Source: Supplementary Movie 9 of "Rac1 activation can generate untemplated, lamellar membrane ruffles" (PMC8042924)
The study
The authors combine lattice light-sheet microscopy, a fast and gentle way of imaging volumes, with optogenetics. Human retinal pigmented epithelial (RPE1) cells express photoactivatable Rac1 (PA-Rac1), a small GTPase switched on by 445 nm light and off when the light is removed. They study membrane protrusions (ruffles) on the upper (dorsal) cell surface.

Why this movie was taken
To follow the three-dimensional shape of a ruffle after photoactivation, using a computed surface rendering. The fluorescence is presumably mCherry-tagged PA-Rac1, which labels membrane; the grey solid is presumably the rendered surface, with raw signal around it. Single panel. The printed clock runs from 0:00:00 to 0:29:39, 299 frames, so about 6 s apart. The printed scale bar is 30 µm. Not stated: when the activating light is on or off, and whether the ruffle-inducing chemical PMA (100 nM) is present, as in some related experiments. No label says which part of the surface is the ruffle.

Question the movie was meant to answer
How do the shape and height of the ruffle behave over time, and how even is the height along its length?

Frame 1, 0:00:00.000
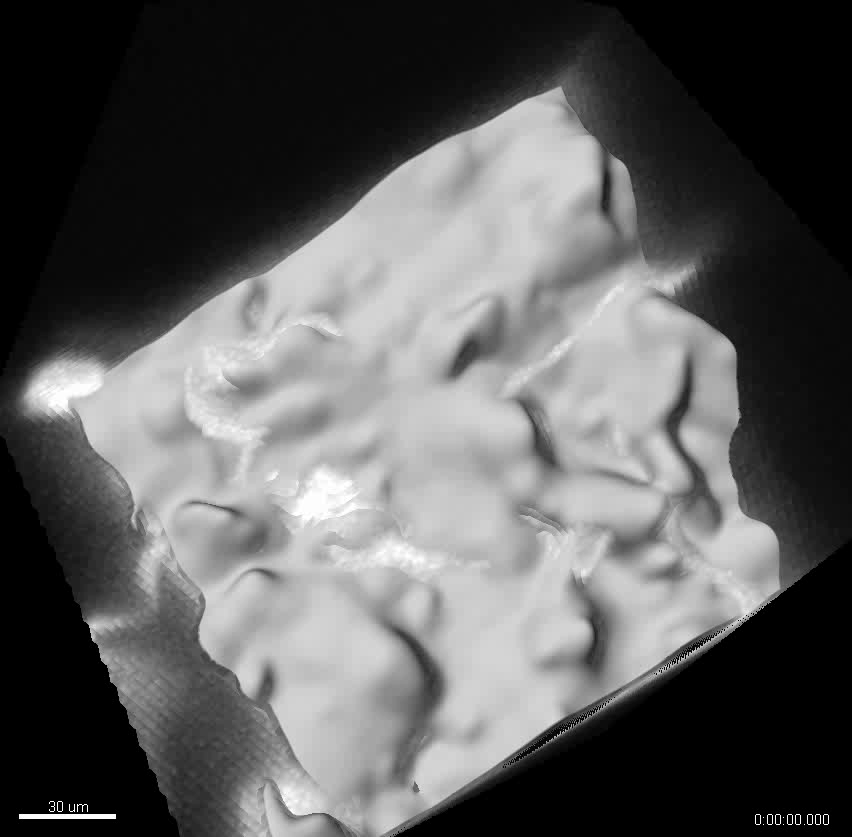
The sheet is the membrane-bounded top of RPE1 cells carrying PA-Rac1, a Rac1 whose effector-binding face is covered by a light-sensitive LOV domain. From other work, 445 nm light loosens that cover, and the lit state of this construct lasts about 43 s (PMC4428443). Uncovered Rac1 recruits the WAVE complex, which turns on Arp2/3; branched actin then pushes the membrane up into a thin, wall-like ruffle. Ruffles fall when assembly slows and disassembly, membrane tension and actomyosin pulling take over, and some fold over to enclose fluid. The experiment asks how high such a wall rises, whether it rises evenly along its length, and how long it lasts.

The dorsal surface looks uneven at the start, with rounded swellings, steep-sided furrows and short crests, although a smoothed fit to weak signal could add some of this. Strong membrane signal follows a curved band and a straighter line, and gathers in a dense patch between swellings. These are probably folded or stacked membrane, perhaps existing ruffles or cell borders, too thin for the smoothed surface to capture. By the printed bar the sheet is roughly 160-200 µm on a side, yet another movie of this study frames a whole cell about 50 µm across. Either several cells are in view or the bar overstates distances, so lengths and speeds are provisional. One frame cannot show whether Rac1 is already active.

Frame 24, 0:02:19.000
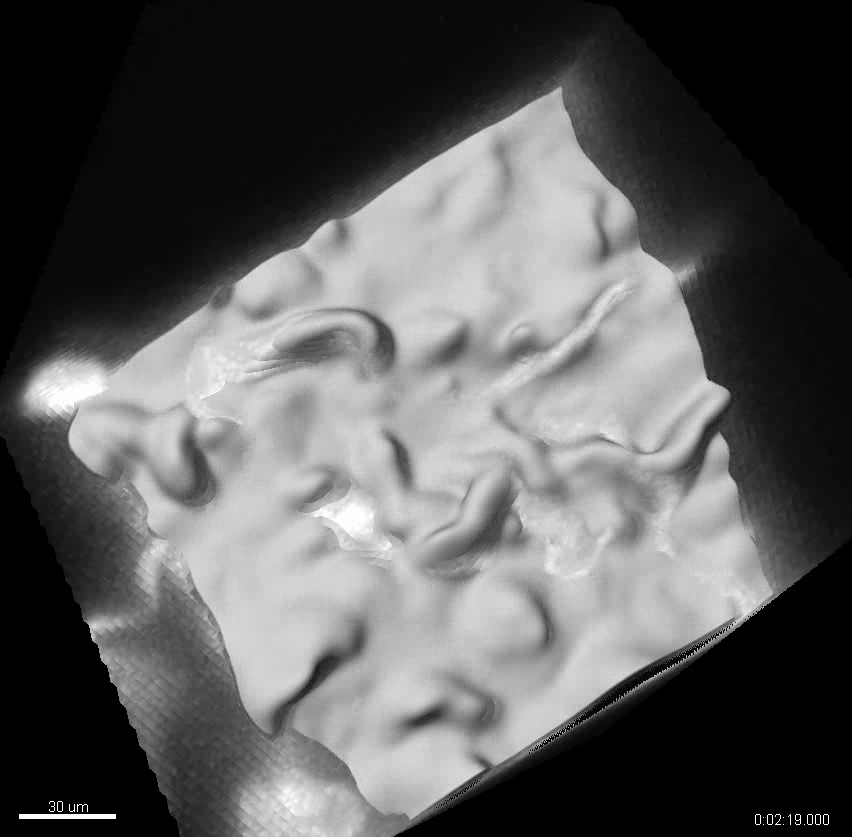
The cell is now raising narrow, steep-sided membrane walls, as expected if Rac1-driven Arp2/3 assembly is pushing locally faster than tension and actomyosin can pull the membrane down. In the middle of the sheet, a low crest becomes an upright ridge between about 0:49 and 1:31, hooks over by 1:55, and remains as an oblique wall roughly 30-40 µm long. Another wall arches up beside the curved membrane band from about 1:37 and is larger now; it stands out most along its bend and fades into the band, so its relief looks uneven along its length. The bending probably means actin growth and membrane pull differ from place to place.

Many of the broad starting swellings shift or vanish within the first minute while these walls rise, so some probably reflect the surface fit to weak signal rather than real baseline relief. The straight line stays put, which favours a cell border. Without the light timing, Rac1 activation remains an inference.

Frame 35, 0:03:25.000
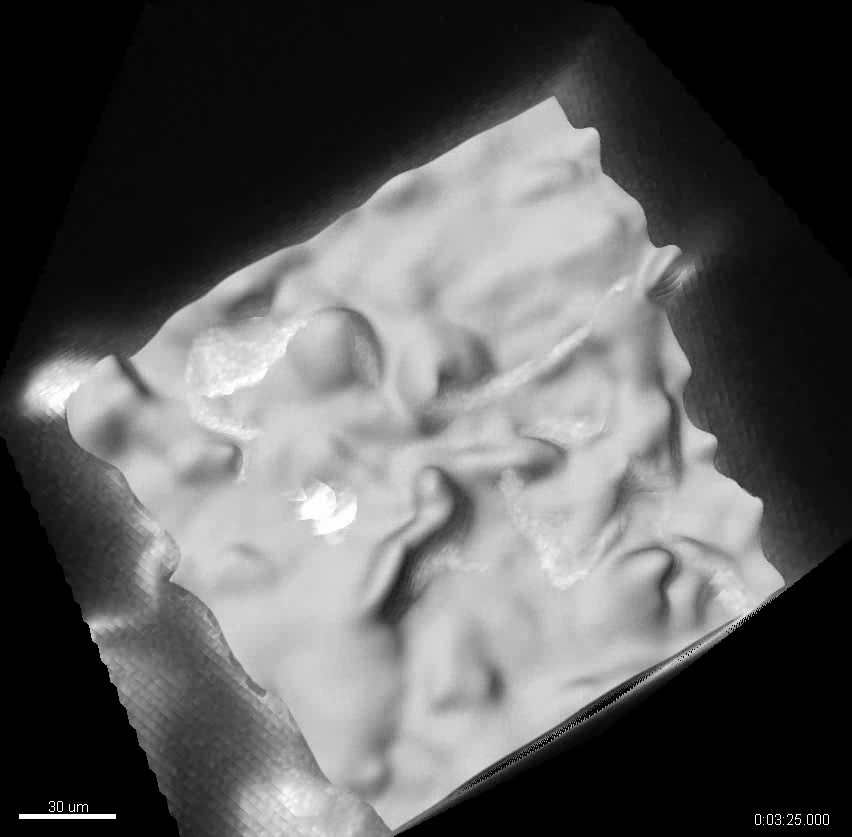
The central ruffle goes through a cycle of growth and partial loss within about a minute. Its wall thickens and bulges by 2:43, as if actin is pushing out its flank and the sheet is folding over. By 2:49 it meets a separate steep step coming from the sheet's lower margin, making one continuous ridge roughly 100 µm long. The outer half then sinks between 3:01 and 3:25, while the inner half persists as a narrower, kinked wall of 45-50 µm. Relief is therefore uneven in both place and time, and probably reflects a local balance between actin assembly and loss or retraction.

The outer step also sweeps sideways about 30 µm in under a minute by the printed bar. Circular dorsal ruffle fronts in other cells move at about 0.18 µm/s (PMC5481797), so this looks fast for an actin front, but with the bar in doubt I cannot exclude one.

Beside the curved band, the arched wall rounds into a mound and strong membrane signal emerges over its former limb. That membrane has not disappeared; it may have flattened, or the fit may have dropped beneath it.

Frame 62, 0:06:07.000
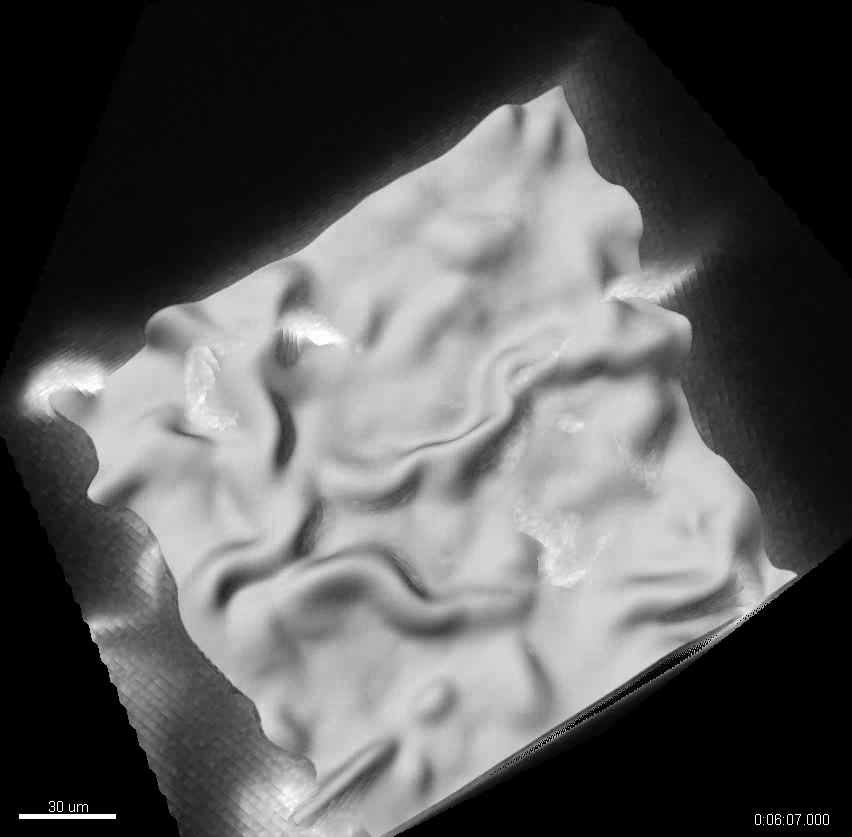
The ruffling surface first loses its main wall, then builds longer ones. The central ruffle swells into a broad slab at 3:48 and shrinks to a short stub by 4:48, suggesting that actin loss or retraction outpaced assembly. From 5:12 an arch grows at nearly the same site, becoming a winding ridge roughly 100 µm long by 6:07. A wall beginning near the sheet's left margin at 4:18 lengthens inward alongside it.

By 5:37 the straight membrane line also gains relief, and it now forms part of a sinuous ridge over 100 µm long. My cell-border reading is therefore less secure: it may be a thin ruffle, or a border where one is rising. Near-simultaneous growth at separate sites could reflect a shared Rac1 trigger, though the light timing is unknown. The winding probably reflects edges lengthening faster than their bases, so they buckle.

Steepness still varies along each ridge. The dense patch fades from view, either because membrane dispersed or because the fitted surface now covers it.

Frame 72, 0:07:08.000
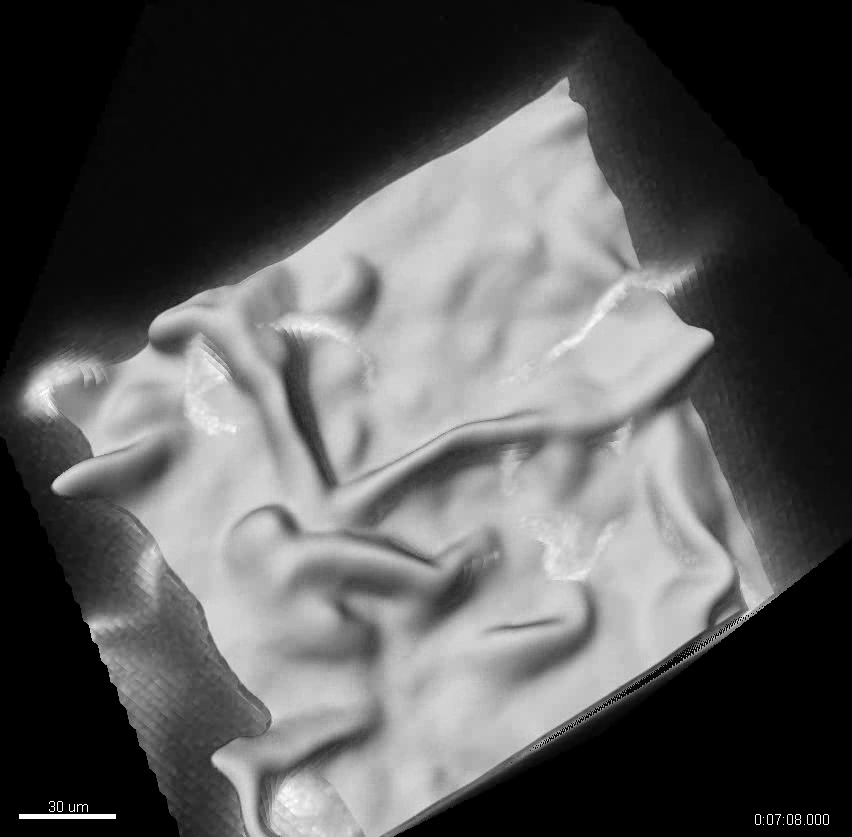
The cell is reorganising its ruffles rather than simply raising or losing them together. The long ridge crossing the sheet loses its bends between about 6:19 and 6:50 and stays upright as a smoother wall, so the excess edge that I thought made it buckle has been taken up, perhaps by membrane tension or by actin filling in the low stretches. Over the same half minute the wall that grew in from the left margin merges into the inner end of the central ruffle: its limb toward the crossing ridge sinks by 6:32, and by 6:50 the joined edges form one rounded, hooked end. At its other end the central ruffle kinks sharply as its low outer limb sinks, leaving about 70 µm, so membrane is being gathered at one end while support is lost at the other.

A narrow, straight wall also sharpens beside the curved band and points at the crossing ridge, with a second limb beside it from 6:56. Nearer the lower margin, a small crest widens after 6:38 into a curved lip about 30 µm long around a narrow slit. This may be a ruffle folding over or cupping, as in the early stages of macropinocytosis elsewhere, but no closure is visible.

The straight membrane line reappears beside the straightened wall, not along its crest. That corrects my joining of the two and makes a border or separate fold more plausible, though fitting may have shifted the wall.

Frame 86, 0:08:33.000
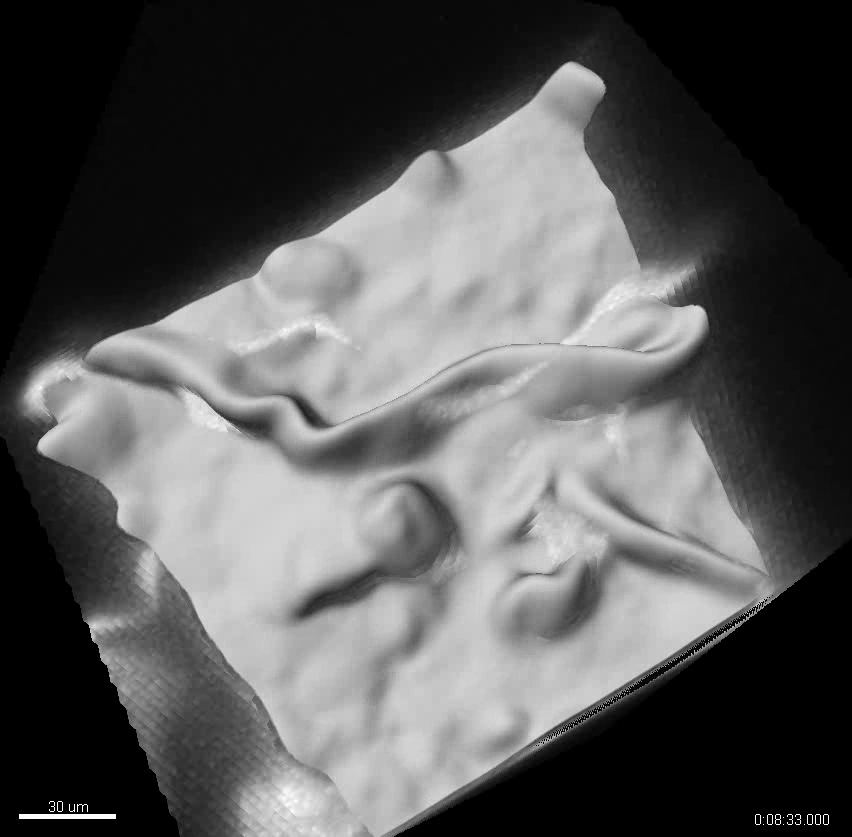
The ruffling surface joins separate walls into one while its smaller ruffles round up or fall. By 7:38 the wall near the curved band bends smoothly into the crossing ridge, and by 8:33 they form a single wall roughly 200 µm long. Its middle develops a taller-looking face from about 8:02, while the stretch toward the curved band stays narrower and kinked, so its relief remains uneven. Actin assembly bridging the low junction is likely, with membrane tension smoothing the bend.

The central ruffle crumples by 7:38 and rounds into a mound 25-30 µm wide by 8:21, suggesting that its support failed and the membrane folded down. The slit-bearing lip curls into a compact cup, then a mound against the dense patch; this fits cupping, but no sealed compartment is visible.

Membrane signal emerges through the tall wall's face, in line with the straight membrane line, so surface fitting may exaggerate the wall's advance across it. The dense patch's return favours covering over the dispersal I considered earlier.

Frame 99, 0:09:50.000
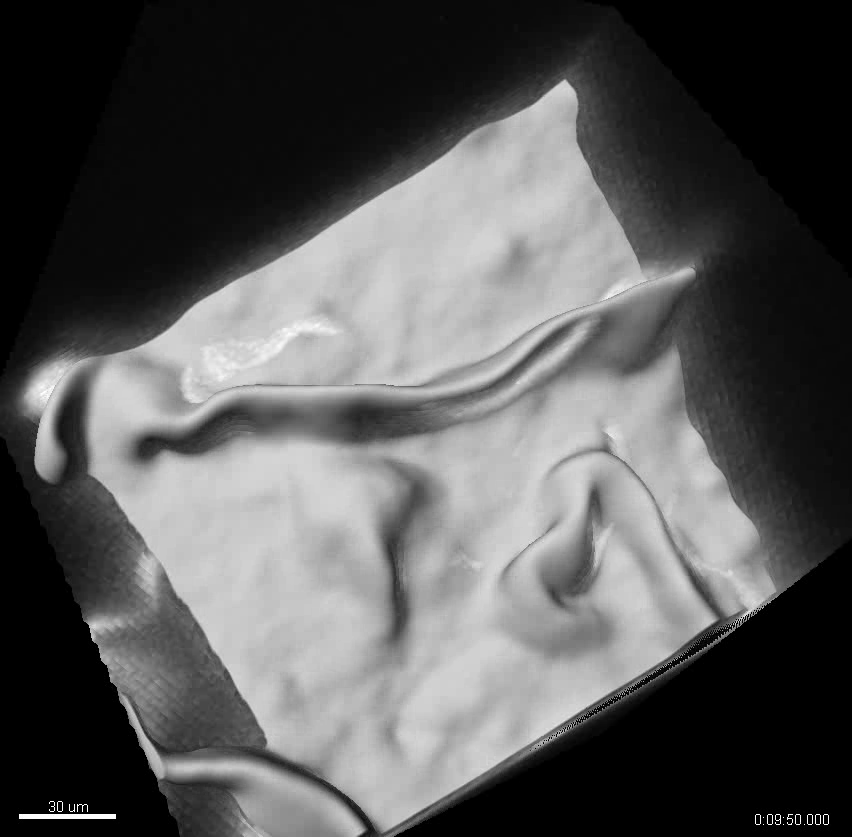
The ruffling surface keeps its long wall upright while straightening it. The sharp kink near the curved band smooths out by 9:26, and the wall's middle shifts about 15 µm toward that band, so tension along the edge may be taking up slack while actin still supports it. At the sheet's left margin, the wall's end separates into its own hooked fold. Its face now narrows to a crest running beside the straight membrane line. This weakens my border reading: both may belong to one ruffle that the fit only partly follows.

The central mound sharpens into an angular ridge by 9:14, then softens to a shallow step, so its earlier rounding was not the final collapse I inferred. Meanwhile, the cup joins the neighbouring oblique ridge, making a hairpin around a narrow pocket. This fits ruffles cupping together, but the pocket still looks open.

The wall appearing near the lower left margin from 9:14 covers already strong membrane signal, so the fit may be capturing an existing fold.

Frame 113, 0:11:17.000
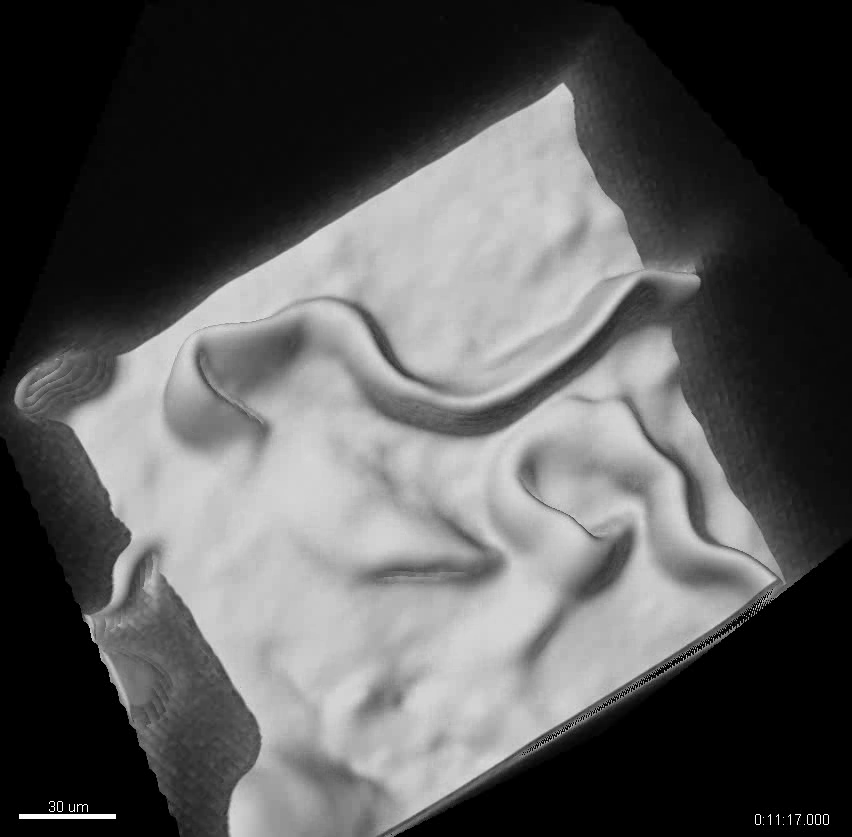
The long ruffle buckles again, so the straightening I put down to edge tension was temporary. From 10:21 its inner half bows away from the central ruffle, its crest shifting about 25 µm in just over a minute, and the wall becomes an S. Its free end curls back from 10:34 into a deep hook by 11:04. Uneven actin pushing along a free edge that outgrows its base probably drives both bends, although added height in this tilted view could exaggerate the shift. The crest covers the straight membrane line as it bows, which fits one shared ruffle better than a fixed border.

The hairpin pocket widens from 10:34 into an open basin about 35 µm across. Its rims move apart, so nothing here supports macropinocytic closure.

The central ruffle's old step fades by 10:34 while a ridge at a steep angle to it sharpens, suggesting local disassembly beside renewed assembly. The lower-left wall lengthens, then sinks to a mound by 11:04 as other folds persist, so ruffle lifetimes differ locally.

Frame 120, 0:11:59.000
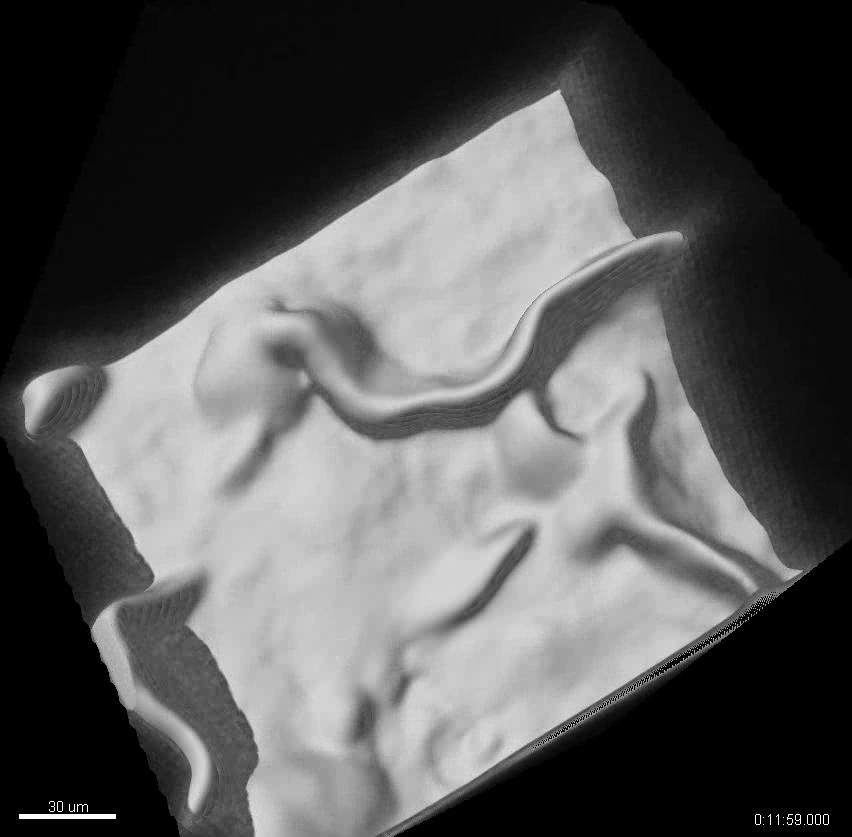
The ruffling surface redistributes its relief along the long wall while smaller folds around it come apart. The wall's outer half, near the curved band, shows a progressively broader face from 11:29, with its crest displaced about 13 µm, so it is probably gaining height. Its inner free end loses its deep hook by 11:41 and slumps into a mound with a low trailing limb. Actin assembly probably outpaces loss at one end but not the other, so height remains uneven along a single ruffle.

Between 11:29 and 11:41 the basin's rim breaks up, leaving a curved lip about 20 µm long against the long wall and a separate branching ridge. This cup failed to seal. The central ridge swings steadily through roughly 45°, which could mean growth on one flank and loss on the other.

The lower-left ruffle regrows. A narrow crest lengthens through the exposed membrane signal from 11:41, reaching about 65 µm; such rapid lengthening may partly be a low fold rising above the displayed signal.

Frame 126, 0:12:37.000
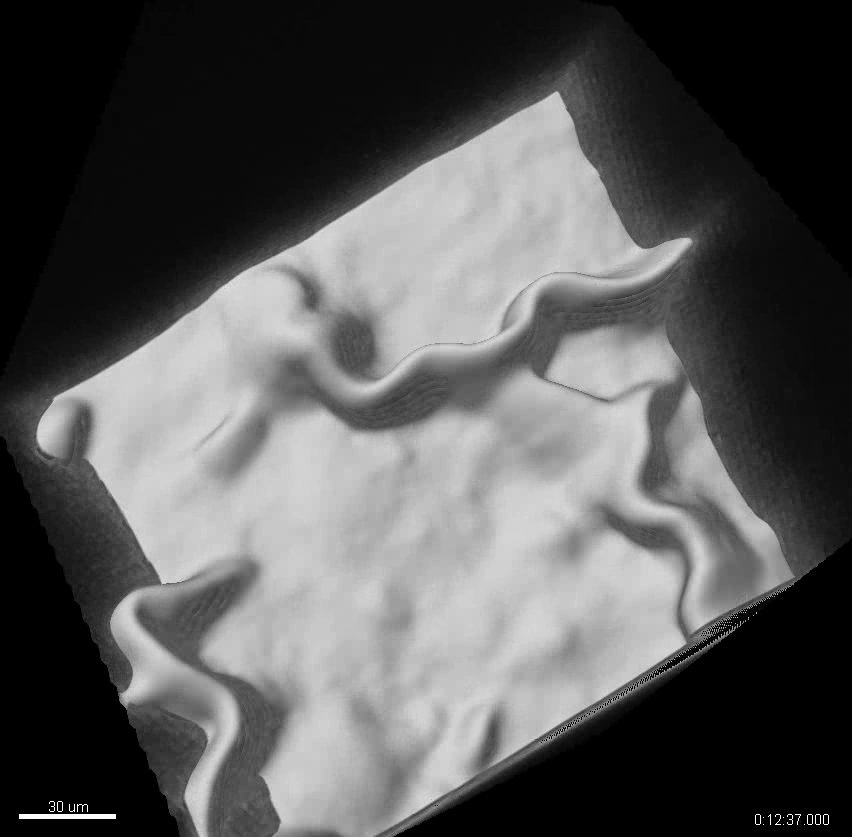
The cell is losing its central ruffle while the ruffles around it lengthen and buckle, so lifetime is being set locally. The central ridge shortens quickly between 12:06 and 12:18, leaves a stub and is gone by 12:37; actin disassembly there has probably outrun assembly, letting tension flatten the membrane.

Over the same period the lower-left ruffle extends from roughly 100 to 130 µm, shows a broader face and winds more tightly, as expected if actin keeps pushing an edge that outgrows its base. The long wall's outer half and the branching ridge also gain bends, the ridge's outer end shifting about 25 µm along the lower margin.

The curved lip straightens and lengthens until it joins the branching ridge by about 12:31. My statement that the cup failed was therefore premature: its rim has re-formed. The pocket remains open above, so sealing is still not shown, and so thin an edge could partly reflect the surface fit.

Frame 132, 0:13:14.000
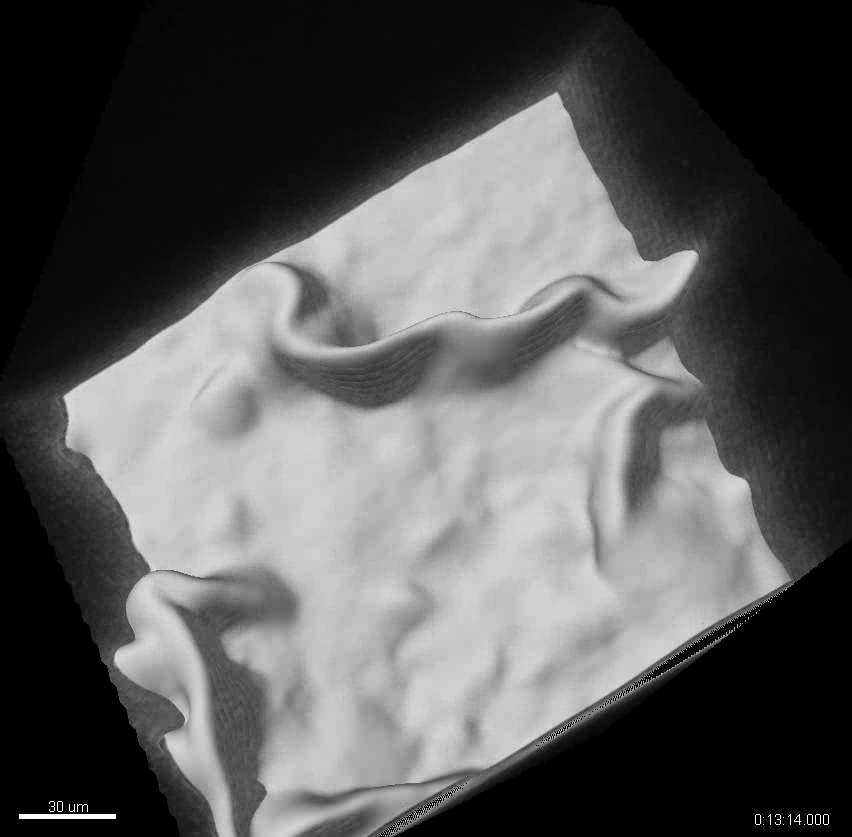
The ruffling surface narrows the pocket between its long wall and the thin lip, bringing the two rims together as a closing cup would. The gap shrinks steadily from roughly 20 µm to a slit, with the lip shifting about 15 µm toward the wall as the wall's base also approaches it. Actomyosin contraction or inward actin growth at the rims could drive this. So my 11:17 reading against closure held only for that moment, though the slit remains visible and the fit could merge close membranes without fusion.

The neighbouring branching ridge loses its outer limb from 12:56, while its inner part straightens into a stubby wall, suggesting local actin loss beside surviving support. The long wall's inner mound sharpens again into a hook, so its slump was reversible. The lower-left ruffle loses its tight bends as a new ridge spreads along the lower margin to about 70 µm.

